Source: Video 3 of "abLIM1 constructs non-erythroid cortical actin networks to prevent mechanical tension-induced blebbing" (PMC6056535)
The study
The authors use siRNA to deplete abLIM1 in cultured human cells, and test what this protein does in the cell cortex, the thin actin-rich layer beneath the plasma membrane, and in cell behaviour.

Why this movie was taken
It follows free migration of sparsely seeded hTERT-RPE1 cells, so that neighbours have little influence. Cells were transfected with siRNA for 36 h, re-plated at 10% confluency, and imaged from 12 h after re-plating. Left panel: control siRNA (Ctrl-i). Right panel: siRNA against abLIM1 (abL1-i1). The image is grey, relief-like transmitted light with no fluorescent marker; the exact contrast method is not stated. Coloured dots and lines are added tracks of the nucleus, one colour per tracked cell within a panel; colours do not report any molecule. Frames are 6 min apart, for 10 h (printed clock 0 to 600 min). A scale bar is drawn at lower right of the right panel; its length is not given in the available text.

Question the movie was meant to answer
How do the shape, surface and movement of single migrating cells compare between control and abLIM1-depleted cells?

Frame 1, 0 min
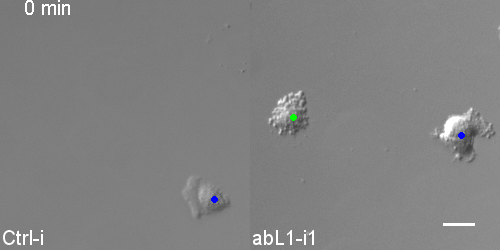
A migrating RPE1 cell moves by coordinating its actin cytoskeleton: branched actin polymerization pushes a flat lamellipodium forward, adhesions grip the substrate, and myosin II contracts the cortex and pulls up the rear. The cortex, an actin mesh tied to the membrane, also has to withstand the cell's internal pressure. Where it is weak or detaches, cytoplasm pushes the membrane out as a bleb, which normally retracts once actin and myosin reassemble beneath it. The experiment asks whether abLIM1, an actin-binding protein, helps this layer hold the surface smooth and lets a lone cell keep a front and travel.

Twelve hours after re-plating, the control cell is already spread and polarized, with a broad, thin, smooth sheet on one side and the nucleus set back toward the opposite, narrower end. Both abLIM1-depleted cells are covered in small round bumps, most likely blebs. One is studded over nearly its whole surface; the other has a tall, bulging body with knobbly extensions pointing several ways and no single clear front. Such blebbing would fit a cortex too weak for its pressure, but one still frame cannot show whether the bumps cycle, and stress, early death or incomplete spreading could look similar. Movement is yet to be seen.

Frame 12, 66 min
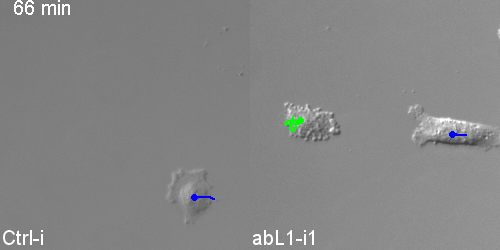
The control cell turns protrusion into travel: its nucleus advances almost straight toward the broad, thin lamella, by roughly half a scale bar. The lamella stays mainly on that side, consistent with a stable front of actin polymerization and adhesion. Its edge is not perfectly quiet: a few round, bleb-like knobs appear on it at 6–24 min, and it stays scalloped to 66 min while the body remains largely smooth. Some surface yielding is therefore normal here, and the depleted cells differ in extent.

The abLIM1-depleted cells spend their shape changes differently. The rounder one switches between states within single six-minute steps: flat with a long arm and few bumps at 6 min, studded by 12–24 min, smoother at 30 min, studded at 36–42 min, flatter at 60 min and studded again at 66 min. Its nucleus loops with little net progress. The other flattens into a spindle within about 24 min, sends out a thin, beaded process by 36–42 min, shortens to a knob at that end by 48 min, then lengthens again by 66 min; its nucleus reverses before ending slightly displaced. This would fit a weak cortex that repeatedly fails and recovers, with no protrusion consolidated as a front. Blebs elsewhere retract over 1–2 min (PMC4632591), so six-minute sampling cannot follow individual ones. Continued vigorous reshaping makes early death less likely.

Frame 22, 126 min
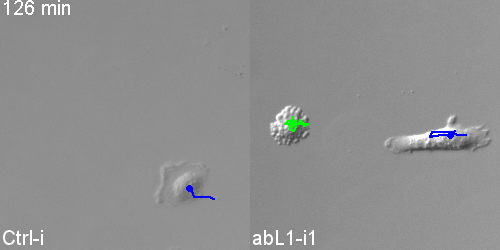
The abLIM1-depleted cells keep generating force but cancel it out. The spindle-shaped one pulls in its long end by about 78 min, is compact with a thin trailing strand at 84 min, then stretches again by 108 min, with a thin, smooth sheet at one end and a ragged, knobby fan at the other. Its nucleus shuttles along this axis and returns almost to where it began the interval. Depletion has therefore not abolished flat protrusion; probably two opposed ends compete under poorly restrained contraction. A new knob on its flank at 126 min suggests the surface still yields locally.

The other cell contracts around 84 min, leaving short strands at opposite poles. It elongates across its former axis by 90 min with only modest bumps, is studded again by 96 min, and rounds into a tightly blebbed ball by about 114–126 min. Weak adhesion or high contractility could explain this, though mitotic rounding or stress remains possible.

The control cell retracts its narrow rear abruptly, between 66 and 72 min. Its broad front becomes knobby, is cut by a notch at 84–90 min, and then re-forms as a wide, thin lamella. Its nucleus turns and advances more slowly than before, so its travel is not uniformly straight, but it does not reverse.

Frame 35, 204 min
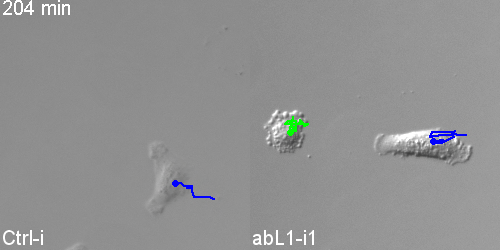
The control cell re-chooses its direction without losing its flat, quiet surface. Its nucleus stalls until about 168 min, with a tiny back-step, while its broad lamella splits into two thin lobes flanking an inward-curving edge. The nucleus then advances toward that edge. Probably two actin-driven fronts now compete, but contraction and adhesion still give net travel.

The spindle-shaped depleted cell repeats its tug-of-war in short cycles. Its flank knob broadens into a lobe by 132 min and shrinks by 150 min, yet a new flank lobe stands out at 162–168 min. Meanwhile the cell shortens by about a quarter at 144 min, lengthens at 150–156 min, shortens again at 162 min, and is a compact, heavily blebbed body at 180 min. By 204 min it has re-extended, with a thin, smooth margin at one end and a ruffled fan at the other. Its nucleus ends near a spot it had already visited. Sheet-like protrusion thus persists, but neither end wins.

The other depleted cell remains a ball for the whole interval, with a changing pattern of bumps and hardly any displacement. Some 78 min without division makes ordinary mitotic rounding less likely; persistent blebbing with poor adhesion, or stress, fits better.

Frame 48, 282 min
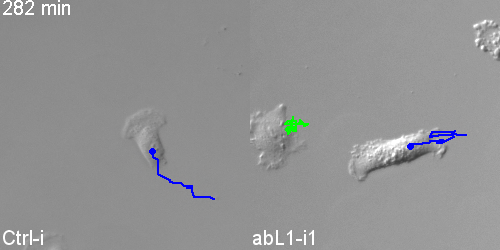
The rounded abLIM1-depleted cell leaves its long ball state, so it has kept the ability to flatten that it showed in the first 90 min. It stays blebbed through 240 min, sends out lobes by 246–258 min, flattens by 270 min, and at 282 min is broadly spread with far fewer bumps and an uneven edge. It re-spreads after about two hours without visible division, which argues against death and ordinary mitosis. Probably renewed adhesion and flat protrusion now hold it down. Its track stays behind as the cell reaches the panel edge, so its displacement cannot be judged from it.

The spindle-shaped depleted cell breaks its stalemate: one end extends, the opposite end withdraws, and the nucleus leaves its old range, mostly between 216 and 228 min, then slows. A flank lobe that peaks near 240 min subsides, while the body remains blebbed. Depletion therefore hinders but does not abolish polarized travel.

The control cell resolves its two fronts: one lobe thins to a tail and snaps in between 252 and 258 min, the other becomes a smooth fan, and the nucleus turns and accelerates toward it. A third blebbed cell comes into the depleted panel from 216 min; a blebbed edge had intermittently bordered the same side up to about 96 min.

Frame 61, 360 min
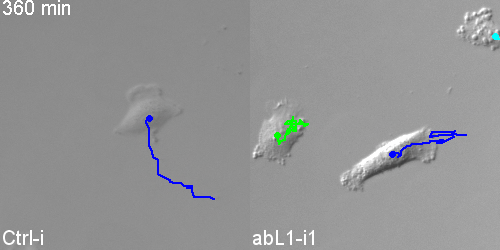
The abLIM1-depleted cells can bleb without rounding up. The cell that had just re-spread is studded again by 294 min, yet it keeps its enlarged footprint, about one and a half times that of its earlier ball. It smooths somewhat at 318–324 min, blebs again at 330–354 min, and by 360 min has a thin margin with blebs mainly at its edge. Spreading therefore does not by itself silence blebbing; adhesion and surface stability seem partly separable. Repeated switching without division fits a cortex that fails and recovers, rather than death or mitosis. Its nuclear track, now rejoined to the cell, shows only a short shift.

The spindle-shaped cell keeps a smooth leading sheet until 306 min. By 324 min the front has collapsed to a narrow neck, and by 348 min it ends in clustered blebs; the nucleus stalls, then edges forward as a new sheet opens at the rear. Probably contraction overcame frontal adhesion. The third cell remains blebbed.

The control cell pulls in its rear and its nucleus advances steadily until 336 min, then slows as pointed side extensions accompany its frontal lobe. Its surface stays smooth apart from fine texture, so changing shape need not involve blebbing.

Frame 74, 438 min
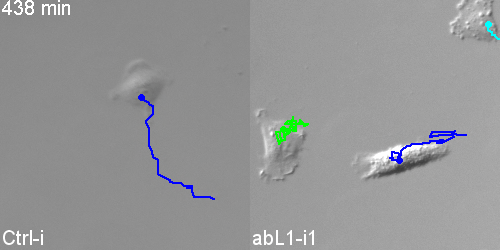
The abLIM1-depleted cells keep protruding but still turn little of it into travel. The spindle-shaped cell's blebbed front narrows to a thin stalk by 396 min, draws out into a long taper by 414 min, then gives way by 426 min to a broad, ragged end. Its rear holds its ground, and the nucleus circles in place, so its earlier polarized run has stalled; probably neither end's adhesions outlast contraction.

The cell that had alternated between ball and spread forms is mostly flat and wider than before, with bumps mainly at its margin and branched extensions around 414 min. Its hold then fails abruptly: at 432 min it is a thick, knobby clump covering little more than half its previous area, and by 438 min it is flat again. Such a fast, reversible collapse suggests contraction briefly overcoming adhesion. Its nucleus doubles back, so spreading alone is evidently not enough for travel. The third cell flattens at 372 min, is studded with blebs again by 390–414 min, and is smoothing at 438 min. Fading focus from about 390 min may hide the finest bumps, but not these changes.

The control cell consolidates a smooth frontal fan and withdraws its side points by 396 min; its nucleus zigzags but gains ground, slowing as side extensions return.

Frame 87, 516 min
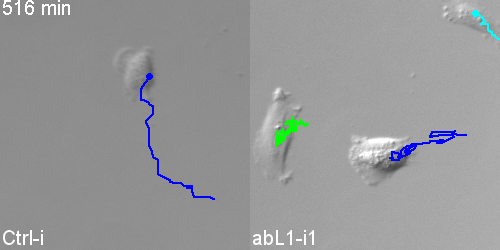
The depleted spindle-shaped cell's ends keep competing, and its nucleus pays for it by backtracking. The rear opens a ruffled margin by 480 min and the nucleus drifts toward it, but by 504 min that rear has collapsed to a thin taper, while the front widens into a lobed, blebbed fan. By 516 min the taper is mostly withdrawn and the nucleus has swung about halfway back, ending roughly 0.4 scale bar behind where it began the interval. Probably rear adhesions gave way under contraction, letting the body recoil forward.

The neighbouring depleted cell, spread and oval at 462 min, elongates into a spindle with knobby ends, yet its nucleus barely moves. The third is densely blebbed by 468–480 min, advances modestly while still blebbed until 504 min, then flattens; blebbing and displacement are therefore not mutually exclusive.

The control cell advances in steps, pausing at 462–480 min and after 504 min. It loses its side points and is compact by 516 min, with slight surface texture but no comparable blebbing. A smooth lobe now lies away from the nucleus, perhaps a new front.

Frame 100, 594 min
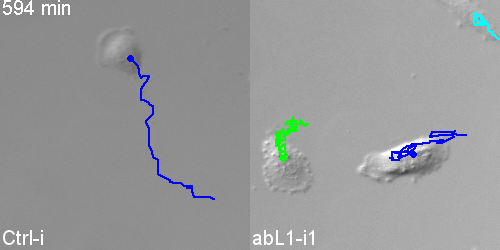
The control cell turns the smooth lobe beside its body into its new front, supporting my earlier guess. The lobe widens into a crescent by 540 min; the nucleus slips sideways and pauses, then follows steadily from about 552 min, consistent with actin-driven protrusion coupled to rear contraction.

The spindle-shaped depleted cell reverses again. Its rear re-extends by 528–540 min while the nucleus moves forward; its front narrows by 570 min as a blebbed lobe broadens behind, and although a smooth sheet reopens in front by 582 min, the nucleus ends slightly farther back. The neighbouring depleted cell draws up abruptly into a thick clump at one end at 522 min and is long and flat again by 528 min. It shortens into a heavily blebbed body by 570 min, then spreads one end into a bleb-rimmed disc that its nucleus approaches. The third cell's nucleus loops back.

Over the movie, the control nucleus ends roughly three times farther from its start than the spindle-shaped cell's, although at six-minute steps both trace paths of similar length, seven to eight scale bars, the depleted one partly inflated by marking jitter. Depletion probably impairs cortical stability and lasting polarity more than protrusion itself, though only one control cell is shown.

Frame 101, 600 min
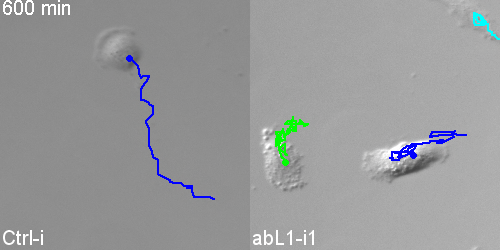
In the last six minutes the abLIM1-depleted cells lose ground at their edges again. The spindle-shaped cell's front sheet, fairly smooth behind a beaded rim at 594 min, pulls back slightly and becomes ragged and granular, with small bumps across the cell body, while its nucleus hardly moves. The sheet probably lost adhesion or actin support and crumpled under contraction. The neighbouring cell's disc narrows as one side withdraws and large round blebs stand out at the opposite, trailing end. Its nucleus still edges farther into the disc, so surface instability does not block every forward step. The third cell changes little.

The control cell's smooth crescent advances slightly, and its nucleus follows by a very small step.

The neighbouring depleted cell's nucleus ends even nearer its start than the spindle-shaped cell's. The depleted cells thus protrude and contract vigorously but rarely stabilize one front; whether that follows directly from cortical weakness, this movie cannot show.

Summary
A lone RPE1 cell travels when actin polymerization and adhesion sustain one front while myosin contraction draws in the rear, and when its cortex withstands internal pressure. The control cell showed a few round edge knobs at 6–24 min and a scalloped edge to about 72 min, then kept a thin, mostly smooth lamella and renewed its direction repeatedly. It split its front around 168–204 min, resolved this by 258 min, and turned a side lobe into a new front from 516 to 552 min. Its nucleus paused and zigzagged but ended about five scale bars from its start.

The abLIM1-depleted cells were heavily blebbed at 0 min. The spindle-shaped cell lengthened and shortened with competing ends, made one directed run around 216–228 min, then stalled and backtracked, ending about 1.6 scale bars away. Its neighbour flipped between studded and flatter forms in the first 90 min, was a blebbed ball from about 114 to 240 min, and spread by 282 min. It blebbed again from 294 min without rounding up, smoothed by 360 min, and drew up abruptly at 432 and 522 min, re-flattening within one frame each time; its nucleus ended about 1.4 scale bars away. A third cell, in view from 216 min, also alternated between blebbed and flatter forms.

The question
The movie answers this partly: the contrast is clear in these cells, but only one control and three depleted cells are shown, one of them for part of the time. The control is flat and largely smooth with usually one dominant lamella, and its nucleus makes sustained net progress (0, 126, 360, 600 min). Depleted cells are blebbed or knobbly, switch between balls, spindles and spread forms, and retrace their paths (126, 360, 516, 600 min). At six-minute steps the nuclei trace similar lengths, about seven to eight scale bars, but net displacement is about 0.7 of the path in the control and 0.2 or less in the two depleted cells tracked throughout. Marking jitter inflates the depleted paths, yet sampled hourly the spindle-shaped cell is still less persistent, 0.4 against 0.9. Thus direction-keeping is lost more than activity. Depleted cells still make flat sheets and sometimes advance, so protrusion is impaired in stability rather than lost. Fading focus after about 390 min weakens late comparisons of fine surface texture. Cortical weakness is a plausible cause, and cells lacking the actin crosslinker filamin A also bleb extensively (PMC3411599), but no actin, tension or rescue is shown.

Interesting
First, the neighbouring depleted cell moved from blebbed ball to spread form without visible division, then blebbed while still spread, and twice collapsed and re-flattened within minutes. Adhesion-supported spreading and cortical blebbing may be partly independent, with contraction bursts overcoming adhesion. I am confident of the switching, not its cause. Imaging actin, membrane and adhesions every few seconds, with mild myosin inhibition, would test it.

Second, the spindle-shaped cell's nucleus shuttled along its long axis as the ends took turns extending and collapsing. Two fronts may compete because neither's adhesions hold. I am moderately sure of the competition, and its mechanism is a guess. Traction force microscopy with a paxillin marker, plus local Rac photoactivation at one end, could test it.

Third, the third depleted cell advanced modestly while blebbed (480–504 min). Blebs may help propel it, or hidden lamellipodia and recoil may do so. My confidence that blebs drive it is low. Fast imaging of membrane and actin, with Arp2/3 inhibition and abLIM1 rescue, would separate these.

